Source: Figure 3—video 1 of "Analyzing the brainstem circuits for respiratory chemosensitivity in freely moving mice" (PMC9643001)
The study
The authors image calcium in brainstem nuclei linked to breathing in awake, freely moving adult mice, using a GRIN lens and a head-mounted miniature microscope, while inspired CO2 is changed.

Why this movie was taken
It is an example recording from the retrotrapezoid nucleus (RTN) of an adult male C57BL/6 mouse. Neurons express GCaMP6s under the synapsin promoter (brighter when calcium rises). Top right: motion-corrected fluorescence, greyscale, field 733 x 574 µm, with hand-drawn regions outlined in blue or red. Top left: fluorescence traces of four regions (C02 and C03 blue, C08 and C10 red); the colours mark two groups set by the authors. Bottom left: inspired CO2 (stepped from 0 to about 3, then 6, then back to 0%) and the whole-body plethysmography breathing trace. Bottom right: video of the chamber. In the two frames seen, traces are plotted in full; their axis runs from 0 to just past 500, probably seconds, but no unit is printed. Playback speed is not stated.

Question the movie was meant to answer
How, if at all, does calcium activity in individual RTN neurons relate to inspired CO2 and to breathing behaviour?

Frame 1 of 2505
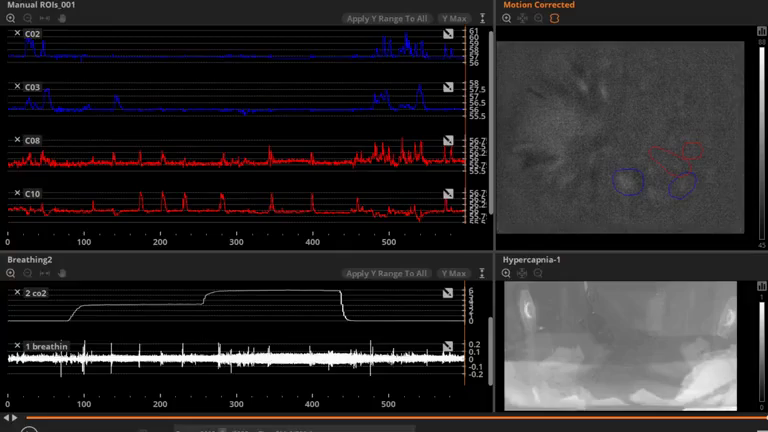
The retrotrapezoid nucleus, on the ventral medullary surface, contains neurons that sense CO2/H+ through proton-sensitive channels and receptors, and also respond to CO2-evoked ATP release from glia. They excite the respiratory network, so rising CO2 normally deepens and quickens breathing. The synapsin promoter labels neurons generally, so GCaMP6s here reports calcium, a slow proxy for spiking, in chemosensory and other cells alike. Stepping inspired CO2 asks which neurons follow the gas and which follow breathing behaviour.

The complete traces already show that the mouse responds: its breathing signal widens mainly at 6% CO2 and shrinks after washout. The neurons do not simply follow. C02 and C03 fire early, are almost silent during CO2 apart from a C03 transient near 140, then burst after CO2 falls. C10 instead gives discrete transients during hypercapnia, some shared with C08, which also bursts afterwards. Some appear near large breathing deflections, so they may mark sighs or movement rather than CO2 level.

The cursor sits at the end of the record, so this frame probably shows recovery in 0% CO2. The outlined neurons are dim, near resting calcium, with only modest signal in one region; the animal's behaviour cannot be read.

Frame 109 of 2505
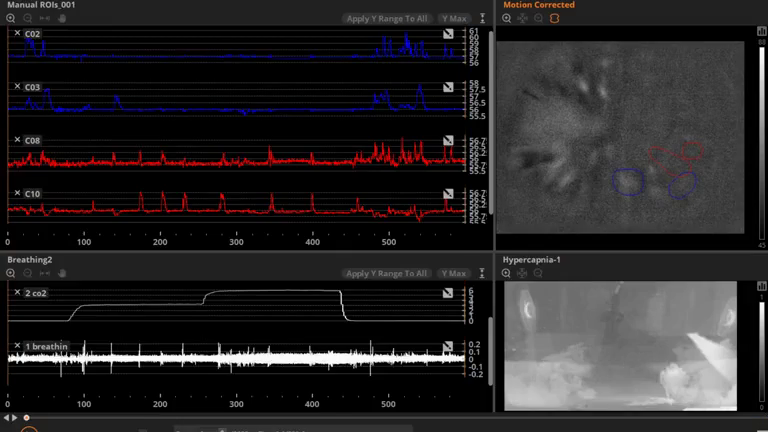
The recording has been rewound rather than continued: the cursor has jumped to time 0, so the mouse is now in its starting 0% CO2 period, and the change from the last frame is not a response. With no added CO2, arterial CO2/H+ should be near resting level and RTN chemosensory drive modest, in line with the narrow breathing trace here.

The four outlined neurons are at or near baseline on their traces. C02 and C03 will raise their calcium at roughly 25 to 55, before inspired CO2 starts climbing near 80, so that activity cannot be driven by the gas and more likely reflects behaviour, arousal or movement.

Cells outside the outlines look brighter than at the end of recovery, with stronger bright and dark patches. They may hold more calcium now, but photobleaching during the session or a shift in focus could give the same difference.

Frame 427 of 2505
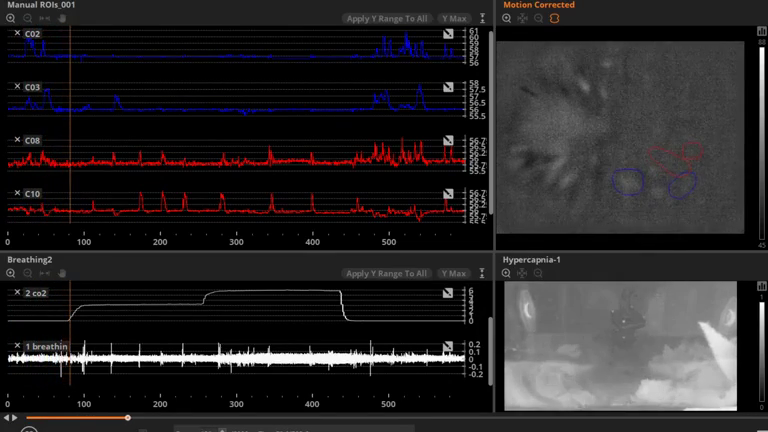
C02 and C03 fire and fall quiet again while the mouse is still breathing 0% CO2, so this bout needs no added gas. The rounded soma (C02) bursts at about 22 to 36 and 43 to 49. The oval one (C03) rises weakly with the first burst and strongly from about 46 to 57, outlasting C02. The two cells therefore share some input but also have separate drive, and a whole-field artefact cannot explain them, because the field is stable at this time. Such large GCaMP6s transients probably reflect bursts of spikes.

The mouse is fairly still during this activity, and nearly motionless during C03's main transient. Vigorous shifting and bedding rearrangement begin only near 60, as both cells go quiet. Gross movement therefore does not drive them; sniffing, grooming in place or an attentive state could, but cannot be resolved here.

CO2 starts rising only near 80, so it did not start their silence. From about 61 the neurons are displaced sideways, by up to roughly 40 µm, so weak activity could be missed. That includes any response to the large breathing deflection near 70, which may itself be a movement signal.

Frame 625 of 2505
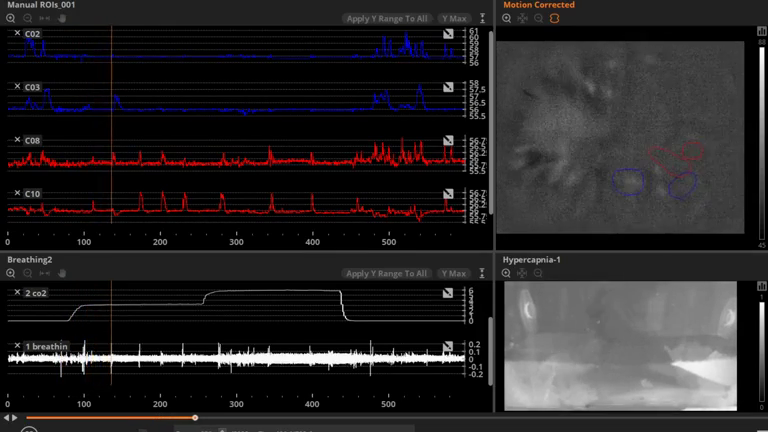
Inspired CO2 climbs to about 3% and levels off by roughly 100, yet none of the four neurons shows a sustained calcium rise. C02 stays flat, C03 shows at most a slight rise near 105, and C08 and C10 give only small, brief transients near 111. A cell that simply encoded CO2 should hold a higher calcium level through the plateau, though modest tonic firing could escape GCaMP6s and the one-photon background. The resting breathing envelope does not widen either, so 3% adds little visible drive to breath size; a change in rate cannot be read from the compressed trace.

The mouse is very active until about 103, and large breathing deflections near 98 to 100 coincide with its most vigorous movement. C10 does not respond, so a large plethysmograph deflection is not sufficient to recruit it. The field is also displaced at times up to about 100, so small responses to the gas onset could be hidden.

The animal is then nearly still. The C08 and C10 transients fall in this quiet spell, just after a small breathing deflection near 109, so a breath-linked input is a better candidate than gross movement.

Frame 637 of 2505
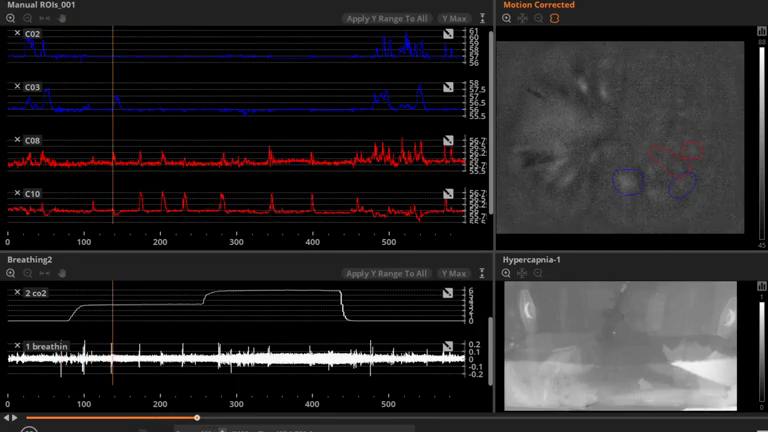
C08 raises its calcium within about two seconds of the large breathing deflection at 135 to 136, while inspired CO2 stays on its 3% plateau, so no change in gas triggers it. A spot brightens in the small rounded outline as C08's trace climbs to a peak near 138. GCaMP6s is slow, so this order cannot show whether the spikes led or followed the breath.

C02, the large rounded soma, also looks fuller, but its trace barely changes. During the deflection the whole field slides sideways by about 15 µm and then returns, carrying the soma partly out of its outline and back. Its brightening is therefore mostly repositioning rather than firing. The oval soma, C03, is still near baseline.

The mouse moves at the same moment: its head or microscope shifts and rises in the chamber. A sigh, a postural change or arousal could each recruit C08, and the movement could itself distort the breathing signal. C10 shows no transient, so a large deflection with movement does not recruit all of these cells.

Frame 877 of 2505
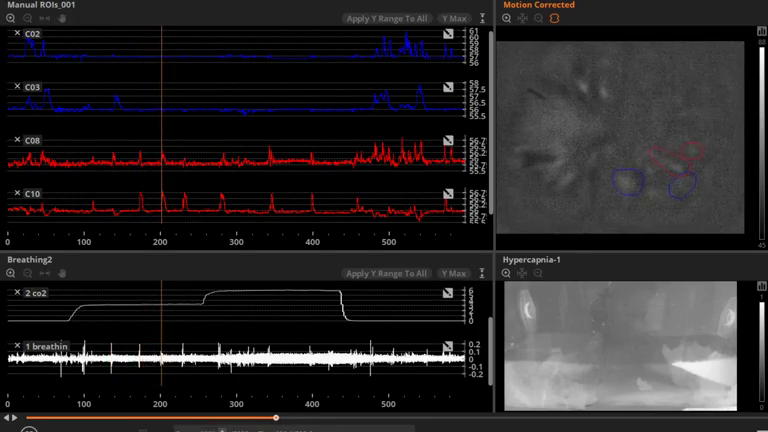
C10 and C08 now fire together in brief bursts while CO2 stays near 3%, so neither burst can be triggered by a change in inspired gas. Both rise at about 171, together with a large breathing deflection at 171 to 172, and return to baseline within several seconds. A second shared rise starts at about 200 to 201, with a breathing deflection roughly half as large. Each burst thus begins at a breathing event, which makes sigh-linked or other breath-linked recruitment a strong candidate. In other work, parafacial neurons expressing NMB or GRP drive sighs when stimulated (PMC12187131), although nothing here identifies these cells. The mouse also makes a small movement at each burst and is almost still otherwise, so arousal is not excluded.

C10's large bursts begin only some 70 seconds after CO2 levels off. Hypercapnia may raise its excitability without setting its calcium level, but elapsed time or changing behaviour could explain this too.

C02 stays flat. C03 gives a transient at about 138 to 149, beginning just after the earlier deflection at 136. C10 dips at the same time, probably because the processed image darkens around a bright neighbour rather than because C10 is inhibited.

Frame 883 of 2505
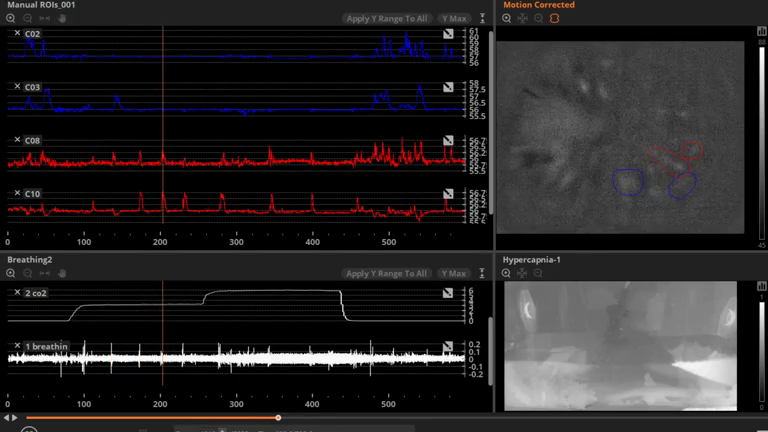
C08 and C10 are now near the top of their second shared burst, at about 203, while inspired CO2 stays flat at 3%, so both cells are probably being recruited by a brief common input rather than by a change in the gas. C10 lights up as an elongated streak with a bright end, and C08 as a spot in the adjoining rounded outline, while C02 and C03 remain flat on their traces. The field stays in register, so these are real local rises.

The breathing trace is enlarged at about 200 to 202, where the burst begins. The mouse moves as well: the dark form of its head or microscope shifts within about one second, and nearby bedding changes, with most of the movement after the calcium has started to rise. A deep breath, the movement, or an arousal that produces both could therefore recruit the cells. GCaMP6s is too slow to show which came first.

The oval region beside C10 dims slightly without a fall in C03's trace. That fits darkening around a bright neighbour, so I would not read it as inhibition.

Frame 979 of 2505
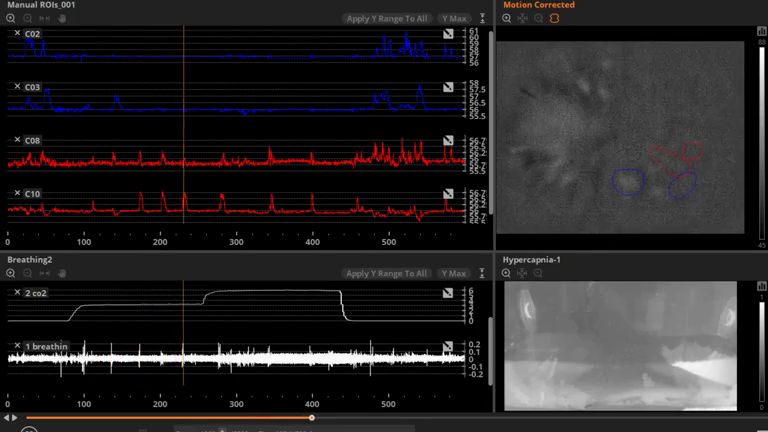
C10 has returned to baseline after the burst at 203 and is now starting a third one at about 229, with only a small accompanying rise in C08. Inspired CO2 is still on its 3% plateau, so neither the recovery nor the new burst follows a change in the gas.

The burst starts with a large breathing deflection at 229 to 230, directly under the cursor. As at 172 and 200, calcium rises together with a breathing event, which strengthens a breath-linked or sigh-linked input. From about 208 to 228 the mouse holds nearly the same posture, with its tether still and breathing even, while C10 is quiet. By 229 the tether has moved and the bedding is disturbed. Movement and the deflection arrive together, so the movie cannot say which one matters, and the movement could add to the plethysmograph signal.

C02 and C03 remain flat on their traces. The field stays nearly in register, and C10's elongated soma is only beginning to brighten.

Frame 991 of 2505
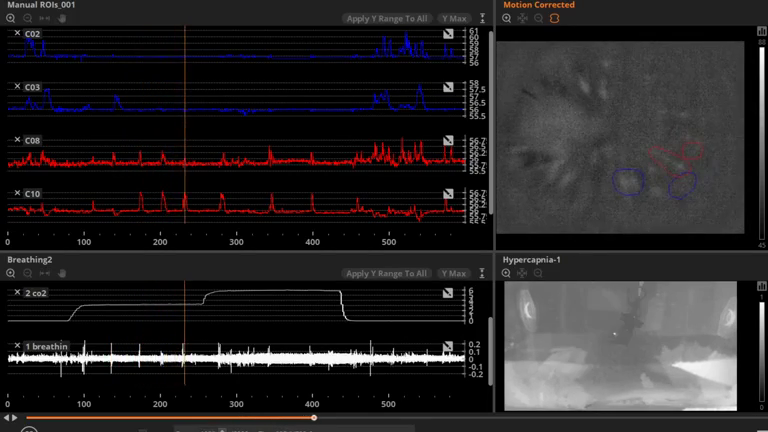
C10 rises to near the top of its third burst, at about 231 to 232, while inspired CO2 holds at 3%. The gas is steady, so a brief recruiting input is still the best explanation. The elongated C10 soma stands out more clearly and C08 rises a little, while C02 and C03 stay essentially flat on their traces.

The breathing deflection at 229 to 230 has just ended, so the calcium peak follows a breathing event by one to two seconds, as expected if a short spike burst accompanied that breath and GCaMP6s then reported it slowly. The mouse also swings its head: the dark microscope moves to mid-chamber within about one second and then barely moves, while C10's calcium is still high. The signal therefore outlasts both the movement and the deflection, and a lasting image shift is not needed to explain it.

A sigh, the head movement or an arousal that causes both remains possible, and the head movement could itself have disturbed the plethysmograph signal.

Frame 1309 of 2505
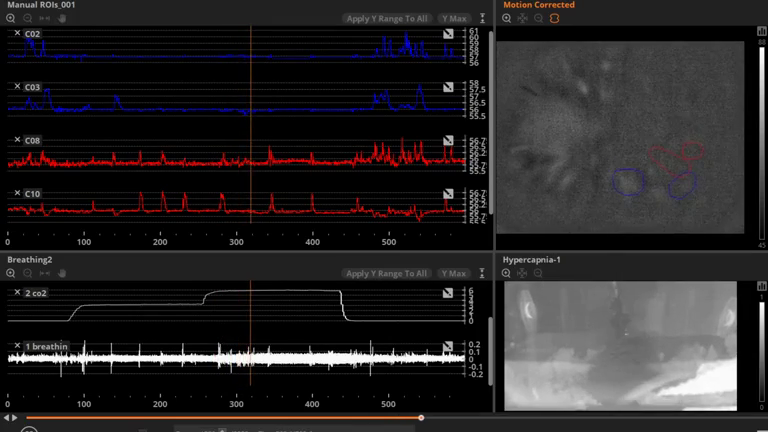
The mouse increases its breathing as inspired CO2 climbs from 3% to about 6%, but none of the four RTN neurons holds a matching rise in calcium. The gas steps up from about 255. The breathing envelope stays unchanged until a large deflection at 276 to 278, then remains about 1.5 times wider. Vigorous movement starts at the same moment, so chemoreflex and activity are mixed here. The drive could come from unsampled RTN cells, other chemoreceptors, or tonic firing too weak to see with GCaMP6s.

C10 begins a burst at about 276, with that deflection and the first movement after some 45 seconds of stillness, and C08 adds a smaller rise near 282. C10 is back at baseline by about 287 while CO2 stays high, so it does not encode the gas level. The sudden restlessness about 20 seconds into the step suggests an arousing effect of 6% CO2.

The mouse keeps moving to about 318, with several further deflections but no clear C10 burst, so neither movement nor a deflection is sufficient. C03's dip near 310 occurs while the neurons are displaced by some 25 µm, so it is not evidence of inhibition, and weak transients could be missed then.

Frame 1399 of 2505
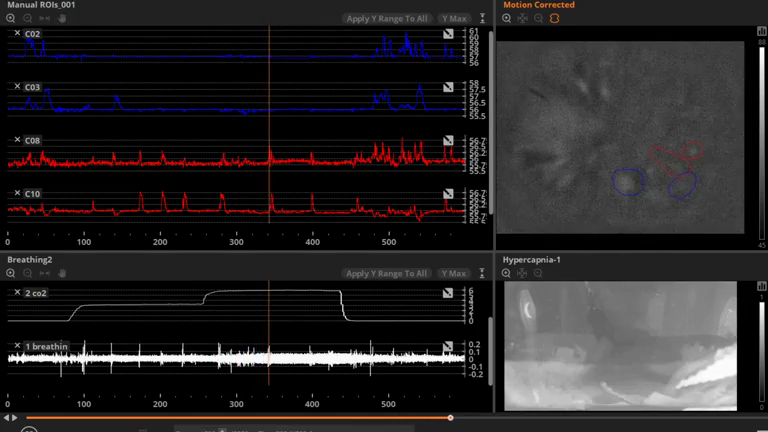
C08 and C10 stay near baseline for most of this stretch, and then another shared burst begins at about 341, seen as a bright spot in the small rounded outline, C08. Inspired CO2 has been at 6% for more than 60 seconds and breathing remains enlarged throughout, so sustained chemoreflex drive alone does not set these cells' calcium. A brief extra input probably recruits them, perhaps onto a CO2-raised excitability. C02 and C03 stay flat.

A breathing deflection stands clearly above the widened envelope at the cursor, at about 341, just as the burst starts. A sigh or other breath-linked event is therefore again a good candidate. The mouse is nearly still from about 325 to 340 and moves strongly at the same moment, so the deflection and the movement cannot be separated.

Neither is sufficient. Near 322 the mouse changes posture with a comparable deflection but without a burst. The field is briefly displaced at that time, so a small response could be hidden, but a large one would probably show. Breathing stays wide through the still period, which supports a genuine chemoreflex rather than movement.

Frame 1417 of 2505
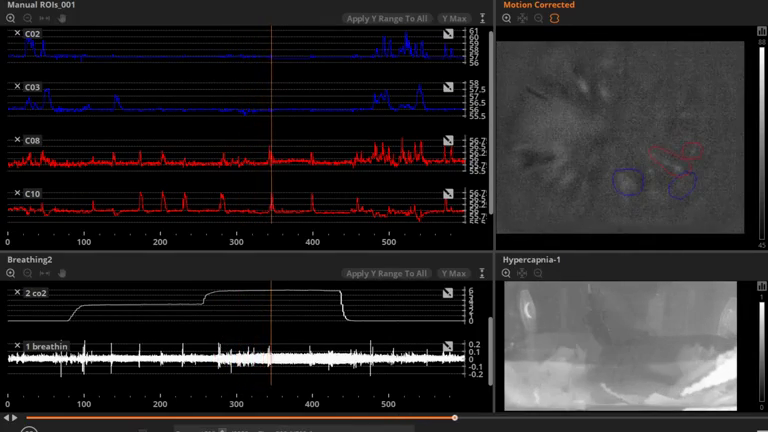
C08 and C10 are now passing through their shared burst at about 341 to 346, with inspired CO2 level at 6%. A breathing deflection at 341 to 343 rides on the enlarged envelope as the burst develops, so a brief breath-linked or arousal-linked input is more likely to recruit them than a change in steady chemoreflex drive.

The cells are not tightly locked together. C08, in the small rounded outline, is brightest at about 341. C10, in the elongated outline, stands out only near 345, and the two traces peak in the same order. Each region's brightness through the record follows its own trace, so this assignment is sound.

The mouse swings its head away and back within about four seconds, and the whole field slides sideways by roughly 15 µm at 342 to 344 before returning as C10 appears. The displacement could hide the early part of C10's rise and exaggerate the delay, but C10 is still bright after the field is back in register, so the burst itself is real. The changing brightness of the rounded C02 outline over these seconds is mostly this displacement, because C02's trace hardly moves.

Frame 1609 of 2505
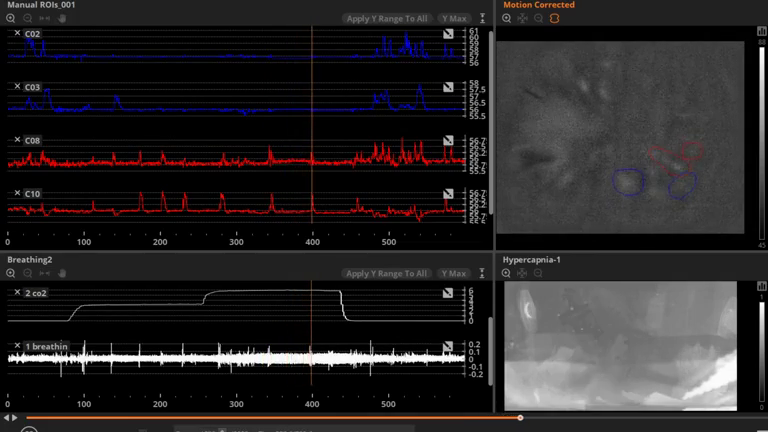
C08 and C10 fall back to baseline after the burst at about 345 and stay quiet for some 50 seconds, then fire together again at about 397. Inspired CO2 holds at 6% and the breathing envelope stays enlarged throughout, so once more the burst cannot follow a change in gas. C02 and C03 remain essentially flat.

A clear breathing deflection at 395 to 396 comes about one second before C10 appears as a bright elongated soma. Every large C10 burst in the movie so far has started at a breathing deflection, which makes chance coincidence unlikely, although other deflections occur without a burst. The mouse is almost motionless from about 350 to 394, with breathing wide but even and both cells silent, then begins to move at 395 to 397. A sigh that accompanies a brief arousal would explain deflection, movement and burst together.

C10's large bursts began about 30 to 45 seconds apart at 3% CO2 and the step up, but are now 55 to 65 apart. That weakens my suggestion that CO2 raises its excitability.

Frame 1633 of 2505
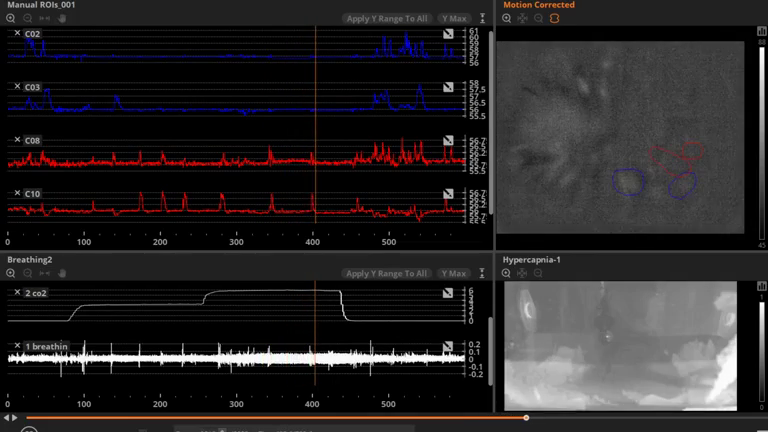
C08 and C10 return toward baseline after a burst lasting only a few seconds, while inspired CO2 stays at 6% and breathing remains enlarged. The chemical stimulus and the ventilatory response thus outlast the calcium signal, so this looks like a brief recruitment ending rather than chemoreflex drive being withdrawn. The bright elongated soma, C10, has faded by about 399 to 400, in step with its falling trace.

The order matters here. The mouse raises and shifts its head during the burst, at about 397 to 399, pauses, then swings its head and microscope down toward mid-chamber at about 401 to 403, with no new burst and no comparable breathing deflection. That second swing is at least as large as the first, so head movement alone does not recruit these cells. The first movement came with a deflection and a burst, which favours a breath-linked event, or an arousal that includes one, over movement itself. The field stays in register, so a focus change is a poor explanation for the fading. C02 and C03 remain silent throughout.

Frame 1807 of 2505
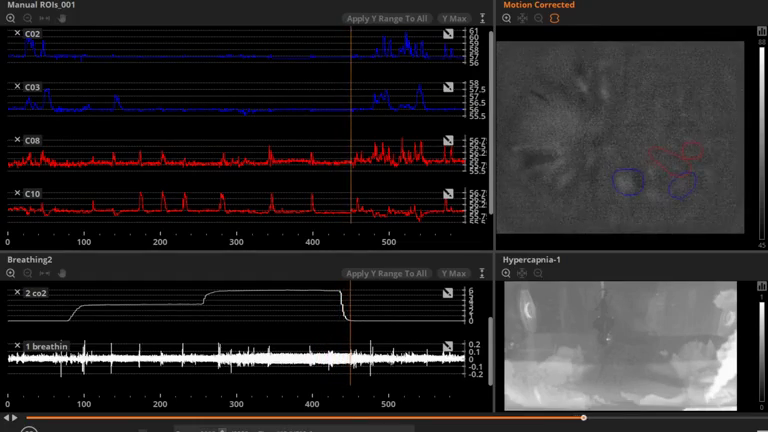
The gas is now removed: inspired CO2 falls steeply from 6% at about 437 to near 0 by 450. Breathing has not yet followed. Its envelope is still almost as wide as on the 6% plateau at the end of this interval. Lungs, blood and brainstem clear CO2 with some delay, so RTN acidity and chemoreflex drive probably lag the inspired trace.

None of the four neurons gives a large transient between about 403 and 449. The fall in CO2 therefore produces neither an immediate burst nor an obvious drop in calcium, although low tonic firing could have stopped unseen.

The mouse is almost motionless until about 449, so the wide breathing in this stretch is a genuine chemoreflex and not movement. Breathing deflections near 420 and 425 occur during this stillness and bring no burst in C08 or C10. A deflection alone is therefore not sufficient, and recruitment may need a particular kind of breath, such as a sigh, or an accompanying arousal. A smaller deflection near 449 is followed at once by renewed movement.

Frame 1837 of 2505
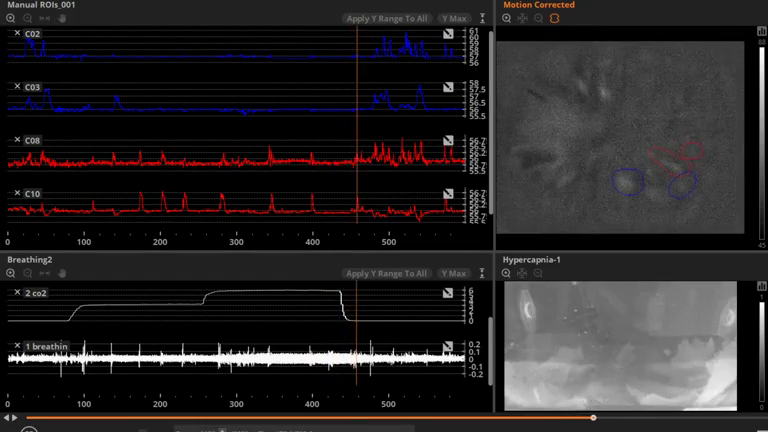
C10 begins another burst, with a smaller rise in C08, at about 457, after inspired CO2 has returned to 0. Breathing is only starting to narrow, with its envelope still about 1.4 times the 3% level, so tissue CO2 has probably not cleared. Ongoing inhaled CO2 is not needed for C10 to fire, but this burst cannot be placed in a fully recovered brain. The interval of about 60 seconds since the last burst matches those at 6%, so removing the gas has not obviously changed the timing of recruitment.

The elongated C10 soma brightens within about one second, in step with its trace, while C02 and C03 stay flat.

The burst comes with one of a cluster of breathing deflections at about 449 to 457. The mouse becomes active at 450 after a long still period, swings its head and reorients through 455 without a burst, then moves again as the burst starts. Gross head movement is thus not sufficient. A breath-linked event at about 456, an act or a rise in arousal remains likelier. The field is displaced only briefly at the start of this activity and is back in place for the burst.

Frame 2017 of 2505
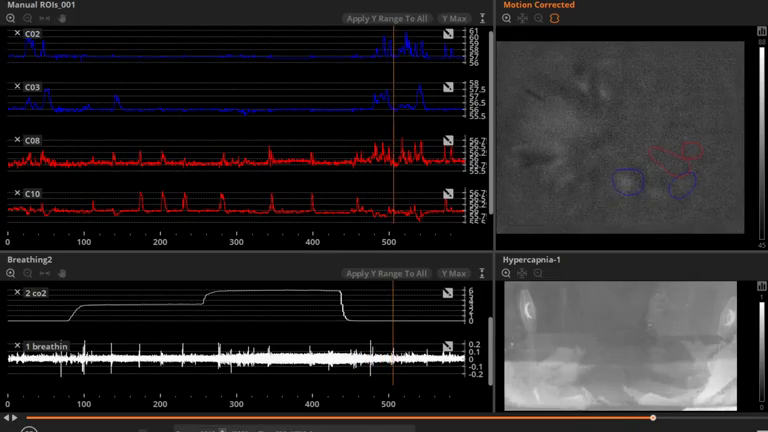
C02 and C03 become active again, about 30 seconds after inspired CO2 reached zero and just as breathing finishes narrowing. Both stay quiet until about 477; C03 then rises first, at 478, and C02 follows at 481, with repeated bursts to about 502 and near-baseline calcium by 506. Their different time courses argue against one uniform focus shift. Activity at 0% CO2, silence during hypercapnia and rebound afterwards match the RTN pattern the same group calls inhibited (PMC10773801). CO2-inhibited somatostatin interneurons occur in this region (PMC8169115), but these cells are not identified.

A large breathing deflection at 475 precedes the bout by about three seconds, so a sigh or arousal could have started it. During most of the bout the mouse holds its head position, and its vigorous reorientation near 506 comes as the cells fall quiet.

C08 bursts repeatedly, largely together with C02, which lies some 200 µm away, so shared drive is likelier than scattered light. C10 gives no burst. Its shallow dip mirrors C03's brightness and probably reflects darkening around that bright neighbour rather than inhibition. C08 can therefore be recruited without C10.

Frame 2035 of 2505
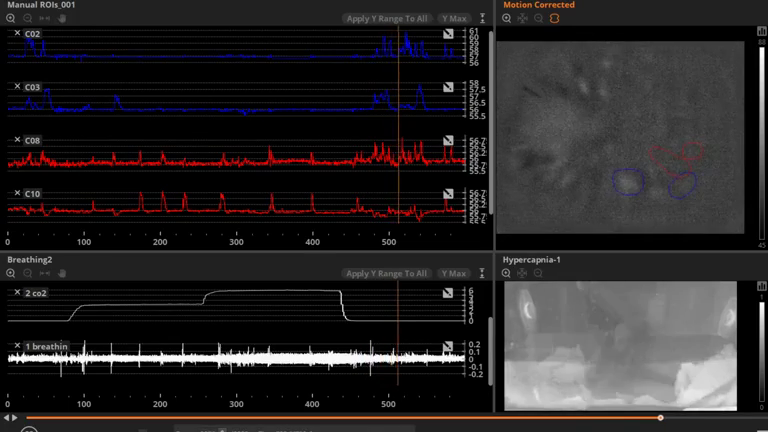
C02 and C03 pause between two bouts while inspired CO2 stays at 0 and breathing remains narrow. Both traces lie near baseline from about 504 to 511. Removing CO2 may therefore permit firing, but it does not hold these cells active; a further condition is probably needed for each bout. The oval outline stays dark, and the rounded one changes no more than background flicker.

The mouse is more active here than at almost any other time. It turns right across the chamber, its head and microscope swing back by about 509, and the bedding is thrown about, perhaps by exploring or digging. The cells are silent through this, just as they fell silent when vigorous movement began near 60. Gross movement thus neither recruits C02 and C03 nor creates a false signal in them, and these cells may prefer quieter acts such as sniffing or grooming in place.

A moderate breathing deflection near 503 to 505, as the movement starts, brings no burst in C10, again showing that a deflection is not sufficient.

